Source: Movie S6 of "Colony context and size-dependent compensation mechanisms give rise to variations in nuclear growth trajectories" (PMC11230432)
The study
The authors film colonies of WTC-11 hiPS cells, which grow as tightly packed epithelial monolayers, in 3D for two days. They segment and track individual nuclei to study how nuclear size and shape vary between cells, over time and across a colony.

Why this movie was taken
It presents the segmentation and tracking output for the "Large" one of three baseline colonies, named for their relative starting areas. No drug was added and the medium was not changed during imaging. Cells express endogenously tagged mEGFP-lamin B1, which marks the nuclear lamina. The movie does not show raw fluorescence: each coloured object is a nucleus segmented in 3D by a deep-learning model and shown as a maximum projection, seen from above. Colours are track IDs, used only to follow each nucleus; they do not encode a measurement. Automated tracks cover interphase and are not continued through mitosis. Single panel, one image every 5 min, clock in hrs:min from 00:00 to 47:20. Scale bar 50 µm.

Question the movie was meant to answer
Can individual nuclei be segmented and followed across this colony, and how do they behave over the two days?

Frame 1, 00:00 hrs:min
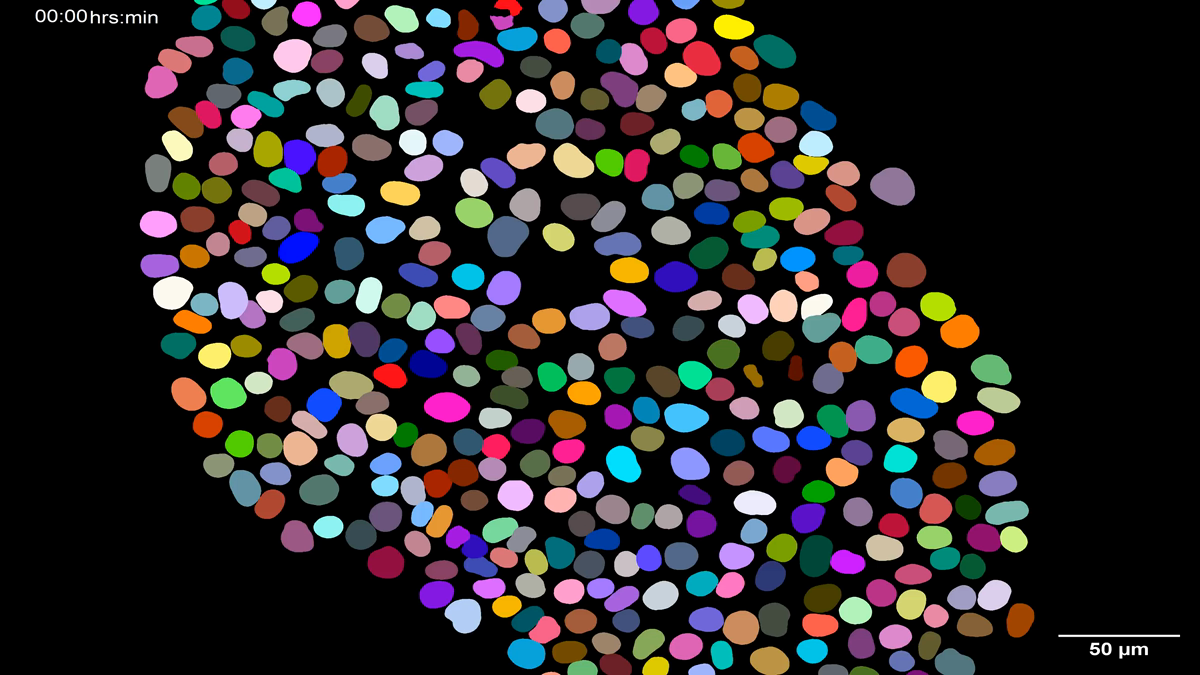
These hiPS cells form an epithelial sheet, its cells held together by cell-cell junctions and attached to matrix below. Each outline is one interphase nucleus, defined by mEGFP-lamin B1 in the lamina, the filament meshwork lining the inner nuclear membrane. In cycling cells generally, the nucleus is born small, expands quickly as import resumes, then grows slowly through interphase to about twice its starting volume. At mitosis the lamina disassembles, and it re-forms around each daughter's chromosomes. With no drug added, the movie asks how individual nuclei follow this cycle while the colony proliferates and crowds.

At the start, the colony is already a large, nearly continuous sheet of nearly 400 nuclei, with free margins on two sides and the rest running out of view. Most nuclei are smooth ovals about 12-17 µm long; they look flatter and more aligned than they are because the picture is squeezed by about 18% along its vertical axis. The mix of sizes fits an unsynchronised population, though differences in cell height and spreading also alter projected area. Two small, narrow nuclei facing each other in the interior, about 95 µm² each, are probably newborn sisters. Some nuclei on the outer margin, including one set apart from its neighbours, look broad, probably flattened where cells have room to spread. Gaps between nuclei are mostly unlabelled cytoplasm, and some may hold mitotic cells without a trackable lamina.

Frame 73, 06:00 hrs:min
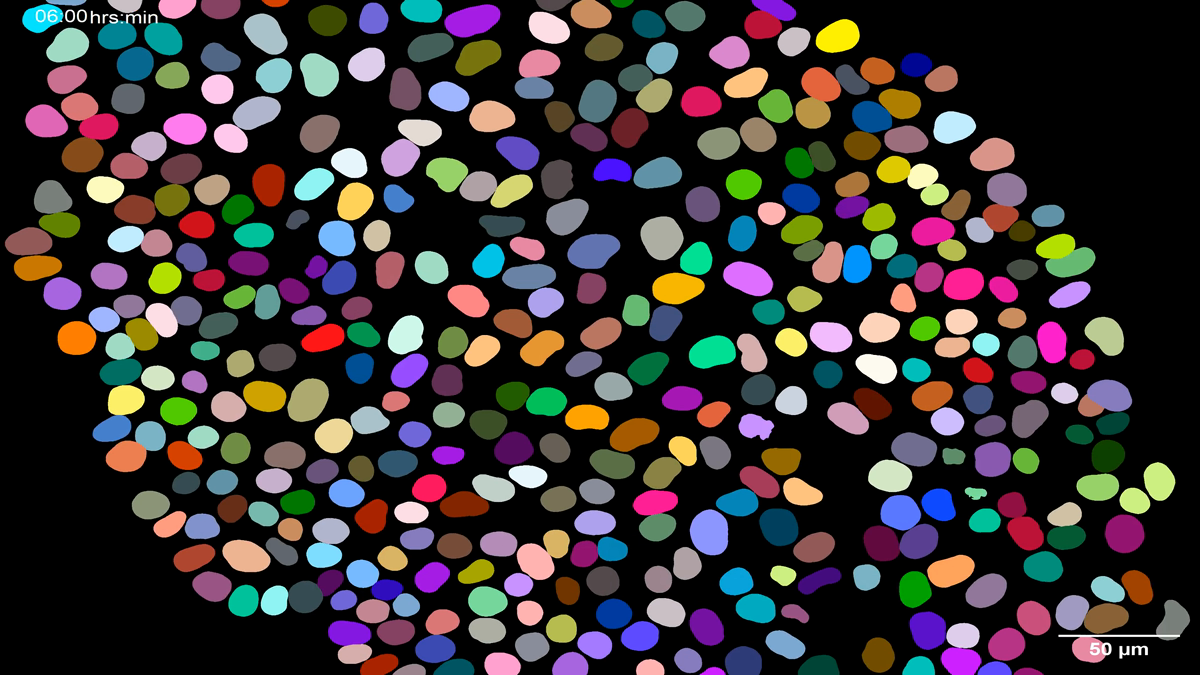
The colony is spreading faster than division fills it. Both free margins advance outward in opposite directions, by roughly 45-65 µm, and nuclei move apart in the interior as well, so stage drift cannot explain it. Nuclear density in the middle of the sheet falls by about a quarter, which growth by division alone would not do. A nuclear-height map of the same colony shows the typical nucleus thinning from 7.0 to 6.1 µm, so the cells are probably flattening and pulling on their matrix attachments, with junctions passing tension inward. The crowding anticipated earlier has not begun.

Meanwhile the cells keep cycling, scattered and unsynchronised. The two small facing nuclei enlarge and round up within the first hour, change more slowly after that, and end about 45 µm apart, which strengthens their reading as newborn sisters. Elsewhere, a nucleus near the right-hand margin becomes lobed at about 03:00, then gives way to two small neighbours, consistent with lamina breakdown and division. By 06:00 another large interphase nucleus nearby has been replaced by two tiny, ragged ones, probably daughters whose lamina is still re-forming.

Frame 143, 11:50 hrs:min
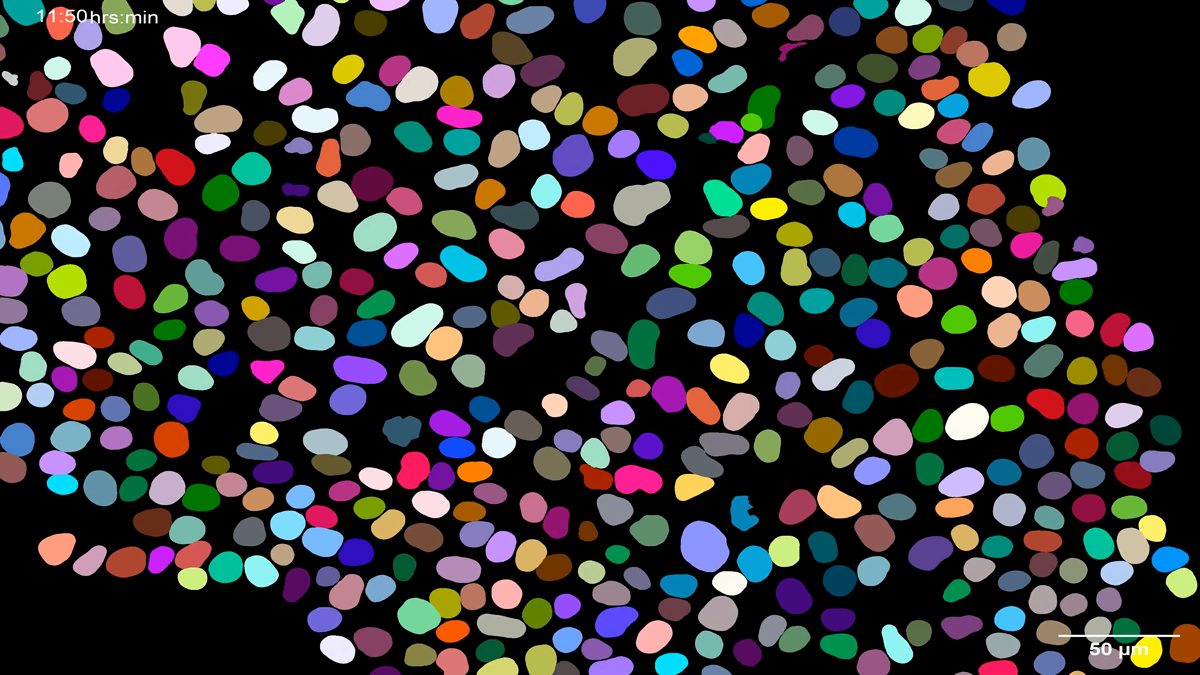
Division and spreading now look closer to balance. The sheet keeps expanding, but unevenly: the left edge leaves view and the upper right margin moves out by roughly 40 µm, while the middle of the right margin and the lower edge advance little. The interior no longer thins obviously, probably because daughters refill the space. Nearby nuclei travel different distances and some change neighbours, so junctions are probably remodelling rather than moving cells as a fixed block.

One interior nucleus shows the cycle well. It enlarges until about 10:00, is still whole at 10:50, and by 11:50 two small, narrow nuclei lie facing each other in its place, probably newborn sisters. Near the left margin, a nucleus is notched at 07:55, smooth at 08:55, ragged at 09:55, then gone by 10:50. Only the ragged stage suggests lamina disassembly; a notch alone does not predict mitosis. A central nucleus has just turned ragged, while its large neighbour stays smooth and keeps growing, so division timing remains individual.

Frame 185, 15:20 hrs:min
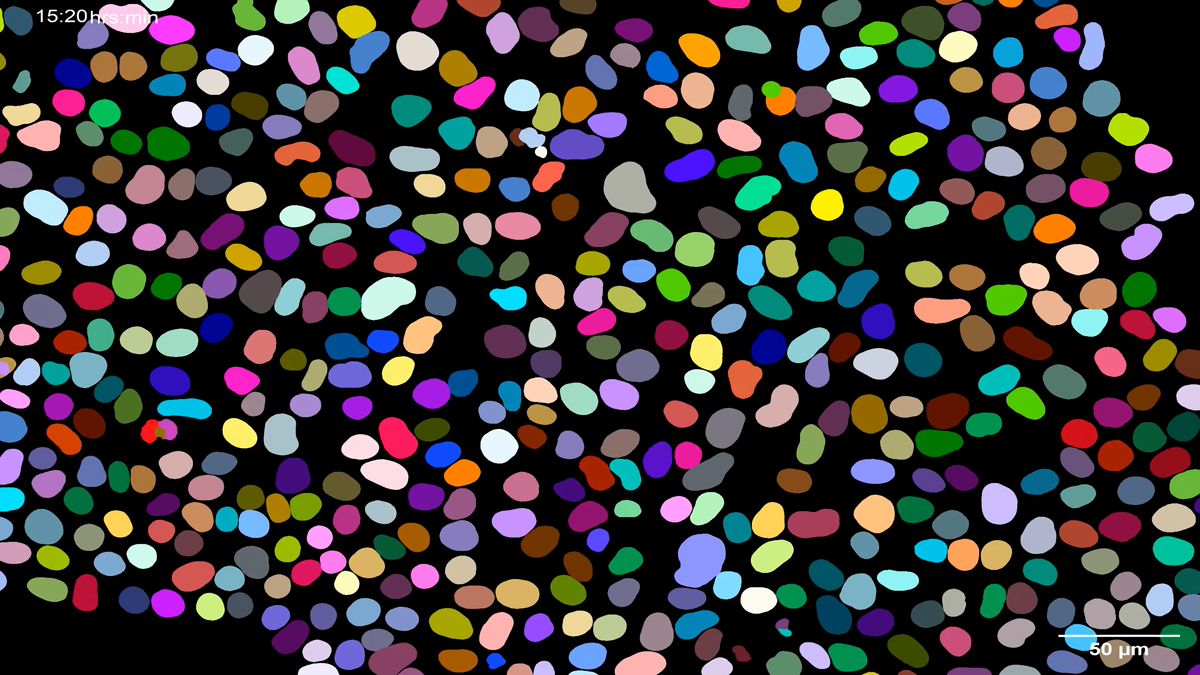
Division continues throughout the sheet while it keeps spreading, so the near balance seen at 11:50 broadly holds. Left-side nuclei move left and right-side nuclei move right, the upper right margin advances roughly 35 µm, and the lower edge, slow before, moves out nearly 20 µm; spacing shows no consistent change.

In the left interior, one large nucleus is whole at 11:50, gone by 12:25 and replaced by two small neighbours at 13:00. These probable sisters enlarge most clearly over the next hour, fitting renewed import after lamina reassembly, and still sit side by side at 15:20. Another nearby probable pair ends about 35 µm apart, so daughters may keep or lose contact as junctions remodel.

Two large nuclei nearby turn ragged before giving way to small ones, and a third has just become a cluster of fragments, probably mitotic lamina. A similar cluster near the upper centre is different: paired lamin images show that nucleus collapsing at 15:05-15:20 into bright, condensed pieces instead of dispersing, so this cell is probably dying. Fragments alone therefore do not separate mitosis from death. The large central nucleus flagged earlier is lumpier but still undivided, so size alone does not trigger division.

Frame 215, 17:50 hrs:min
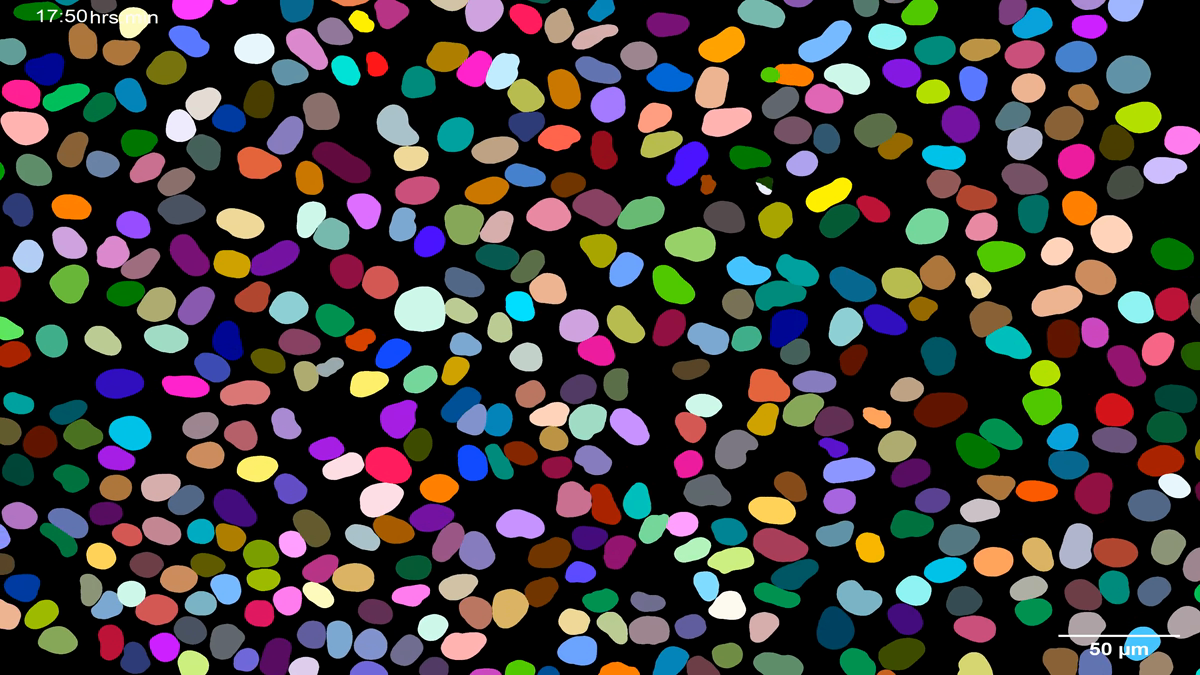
Spreading again outpaces refilling: nuclear density in the middle of the sheet falls by nearly a tenth. In the left interior, two nuclei about 110 µm apart end nearly 150 µm apart, though most pairs at that distance gain only about 10 µm. The lower-left edge moves out of view and the upper right margin advances 10-15 µm, so tension is probably still stretching the sheet.

Division continues within it. The left-interior fragment cluster left at 15:20 is replaced by two small nuclei by 16:10, which favours mitosis there, whereas the upper-central cell that collapsed breaks into bright-field blebs by 16:00, confirming death. One of the two newborn sisters from 00:00 enters mitosis after 17:05 and has two daughters by 17:45, an interphase of about 17 h; its sister keeps growing. A narrow, bar-like nucleus broadens into a large oval by 16:35, through growth, flattening or both.

Two of the largest central nuclei disappear after 16:40 and 17:20 and leave no daughters. In paired images their lamin disperses around a clear zone, as in mitosis, but 20-45 min later each cell rounds up and blebs. They probably died in mitosis; human pluripotent cells undergo apoptosis rapidly when mitosis stalls (PMC6411485). Another large nucleus, lobed at 15:20, becomes round without dividing, so lobing can reverse during interphase.

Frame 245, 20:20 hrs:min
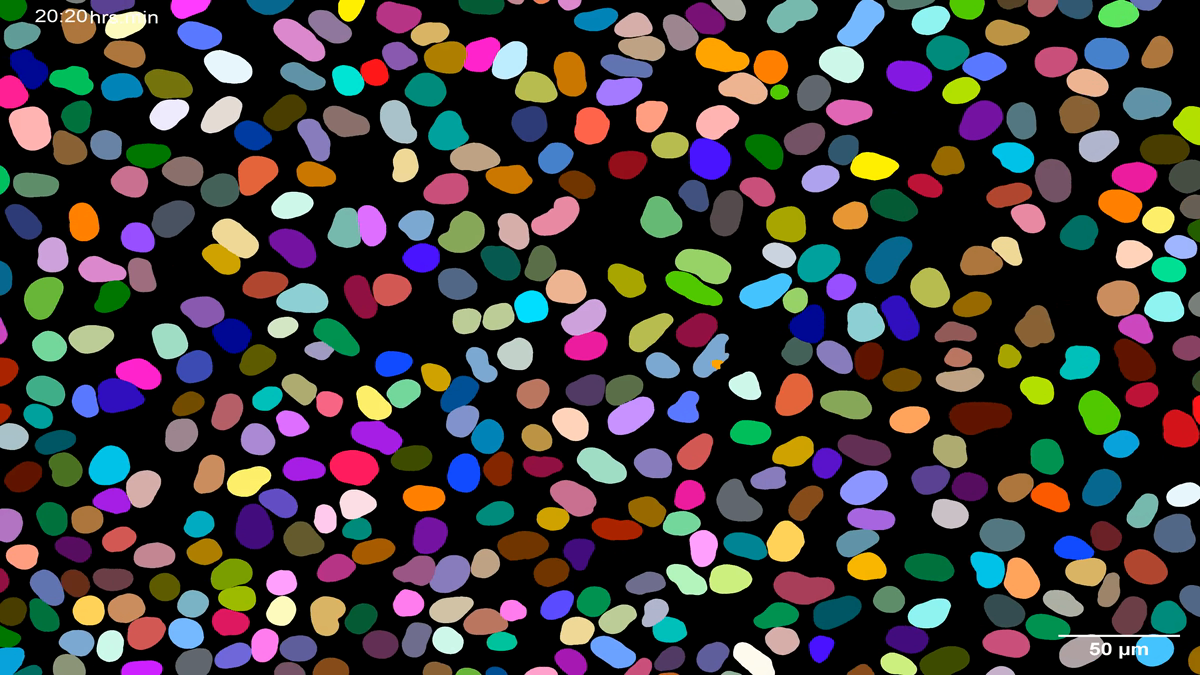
The right interior is both stretching and dividing, and for now stretching gains ground there. Most nuclei on that side move about 5-25 µm rightward while nuclei near the centre shift less and some left of centre move left, so wider unlabelled spaces open. Some of those spaces probably hold rounded mitotic cells, so the lower nuclear density overstates any loss of cells.

One large nucleus there, smooth at 19:05, is notched at 19:30 and gone at 19:55; by 20:20 two small nuclei flank its site about 20 µm apart. That fits lamina disassembly, chromosome segregation and reassembly within an hour. A broad nucleus farther right vanishes by 18:15, and two small probable daughters appear by 18:40, then settle about 20 µm apart.

Two neighbouring large nuclei are missing at 20:20, one ragged at 19:55, so they have probably just entered mitosis. The very large round nucleus left of centre, which had more than doubled in projected area since 00:00, disappears after 19:50. Paired lamin images show its lamina dispersed around a clear zone by 20:10, so this cell has entered mitosis, without daughters yet.

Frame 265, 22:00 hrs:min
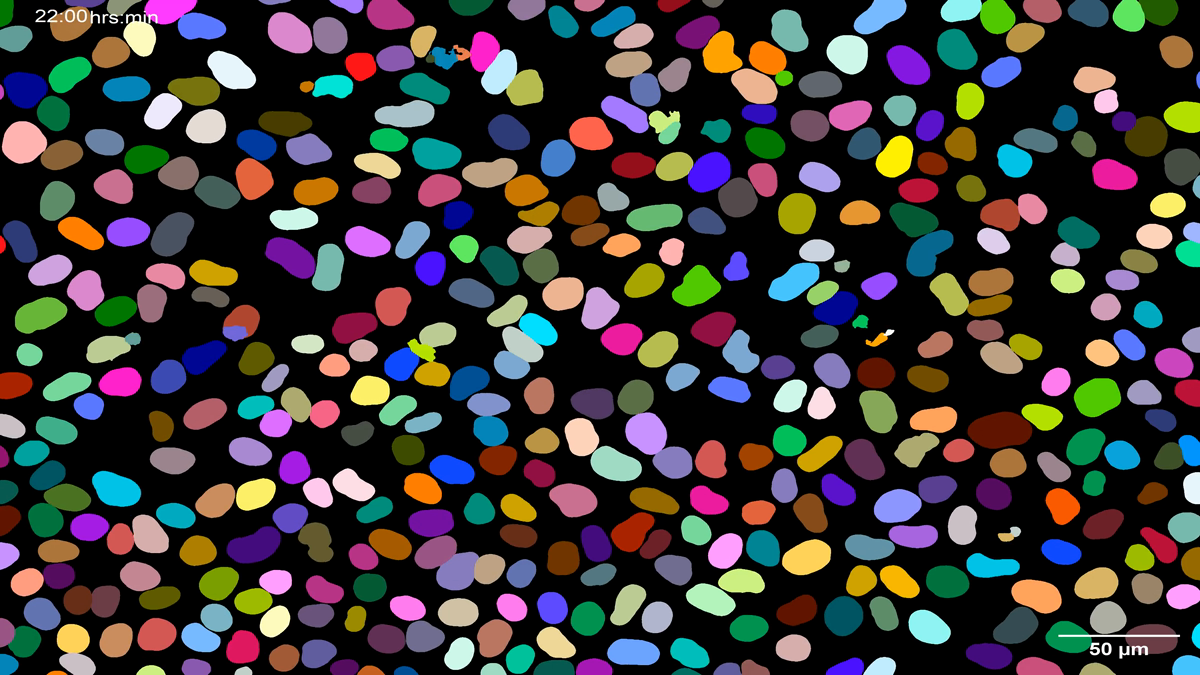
Division is now refilling the right interior while spreading slows to about half its earlier rate. Nuclei nearest the right side still move outward, but typically by only about 5 µm, and some hold position or shift back slightly. Outward pull has probably eased there, or newly divided cells are taking up the slack.

The wide space left by two vanished nuclei contains four small ones by 20:55, supporting the earlier reading that both had entered mitosis. Nearby, a large nucleus is lumpy at 20:35, gone by 20:55 and replaced by two small neighbours by 21:25. Both enlarge by 22:00, fitting lamina reassembly and resumed import. Several large neighbours are lost between 21:25 and 22:00, leaving gaps or fragments; paired images show dispersing lamin without debris, which favours mitosis. Another very large nucleus there stays whole, so timing still differs between neighbours.

The very large nucleus left of centre meets another end. Two crumpled lamin bodies form at its site by 20:45, as if daughters were re-forming, then collapse by 20:55, and the cell blebs in bright field from 21:00. It probably died on leaving mitosis, the third of the largest nuclei to do so.

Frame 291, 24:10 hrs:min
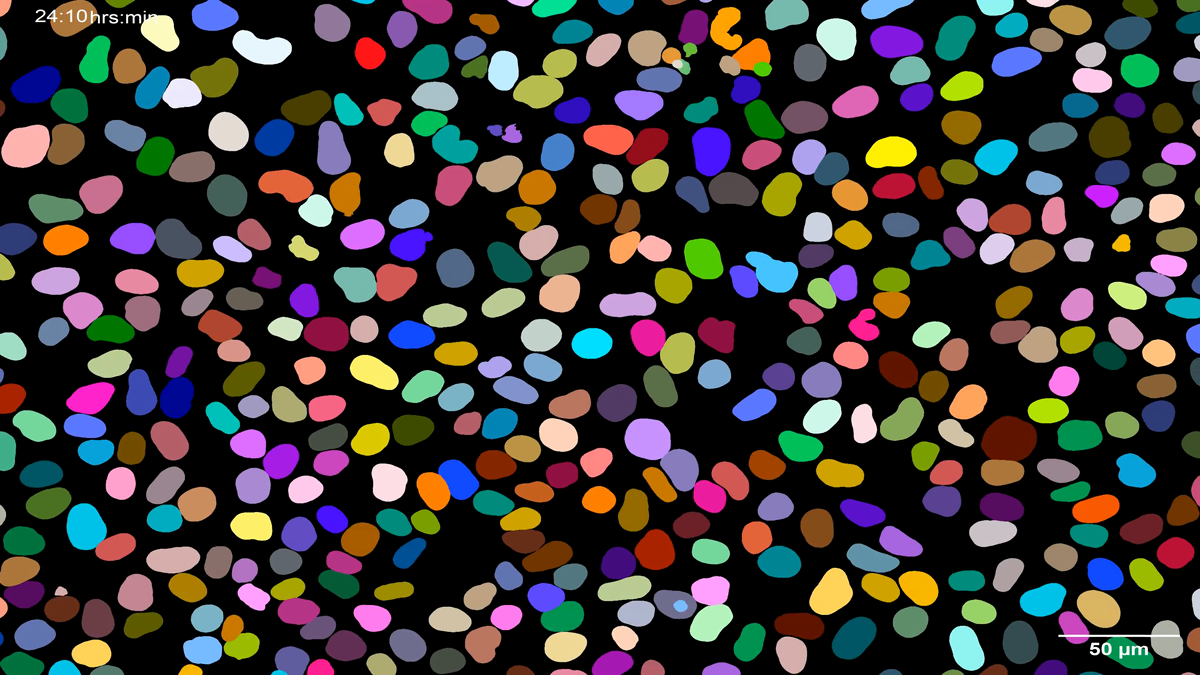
Division continues to refill the right interior, while outward movement, slow at 22:00, picks up again locally. Several nuclei in its lower half move 13-20 µm rightward, whereas the upper right shifts little, so tension or available space probably differs across the sheet.

The fragments left at 22:00 give way to small nuclei by 22:45, supporting mitosis over death. Two of these probable sisters start about 20 µm apart and end nearly 40 µm apart as both enlarge, suggesting renewed import while the cells around them rearrange. A ragged nucleus is gone by 22:20 and flanked by two small ones at 22:45; a lobed neighbour, last seen at 22:20, is replaced by a clear pair by 23:25.

Another large nucleus disappears by 23:50 without evident daughters, probably entering mitosis. The very large one among these dividing cells stays whole, becoming rounder and somewhat larger in projection. It is the remaining sister of the newborn pair seen at 00:00, still in interphase after 24 h although its twin divided at 17 h. Size or neighbouring divisions alone do not trigger mitosis, and sisters need not share their timing.

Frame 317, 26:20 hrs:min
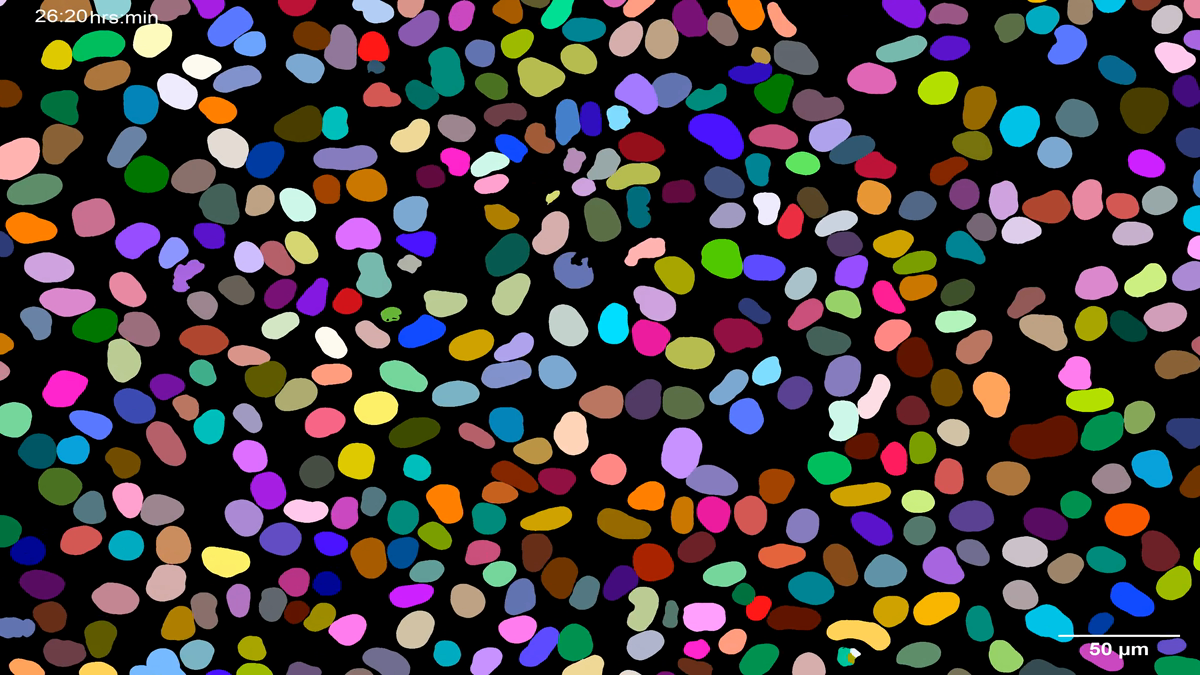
Outward movement has spread more evenly through the sheet: right-side nuclei, including the upper right group that barely moved before, shift about 6-16 µm outward, while far-left nuclei typically move only about 4 µm left, a few of them up to 14 µm. Tension is probably stretching the colony more broadly again, and nuclei are about as thin as they have been, near 4.8 µm in the height map. The very large right-interior nucleus, still undivided, lengthens from about 23 to 30 µm, perhaps through cell stretching, growth or pre-mitotic shape change.

Divisions continue to add cells. A large nucleus beside it is lobed at 24:30, gone at 24:55 and replaced by two small, ragged nuclei about 20 µm apart by 25:15. These probable sisters soon smooth, fitting lamina reassembly. Left of the upper centre, several nuclei vanish by 24:55, then small ones fill the gap, favouring division over cell loss.

In the upper right interior, one nucleus turns ragged at 25:35 and breaks up, while two others disappear after 25:35 and 26:00. All three cells have probably entered mitosis, temporarily widening the unlabelled spaces; no clear daughters are visible yet.

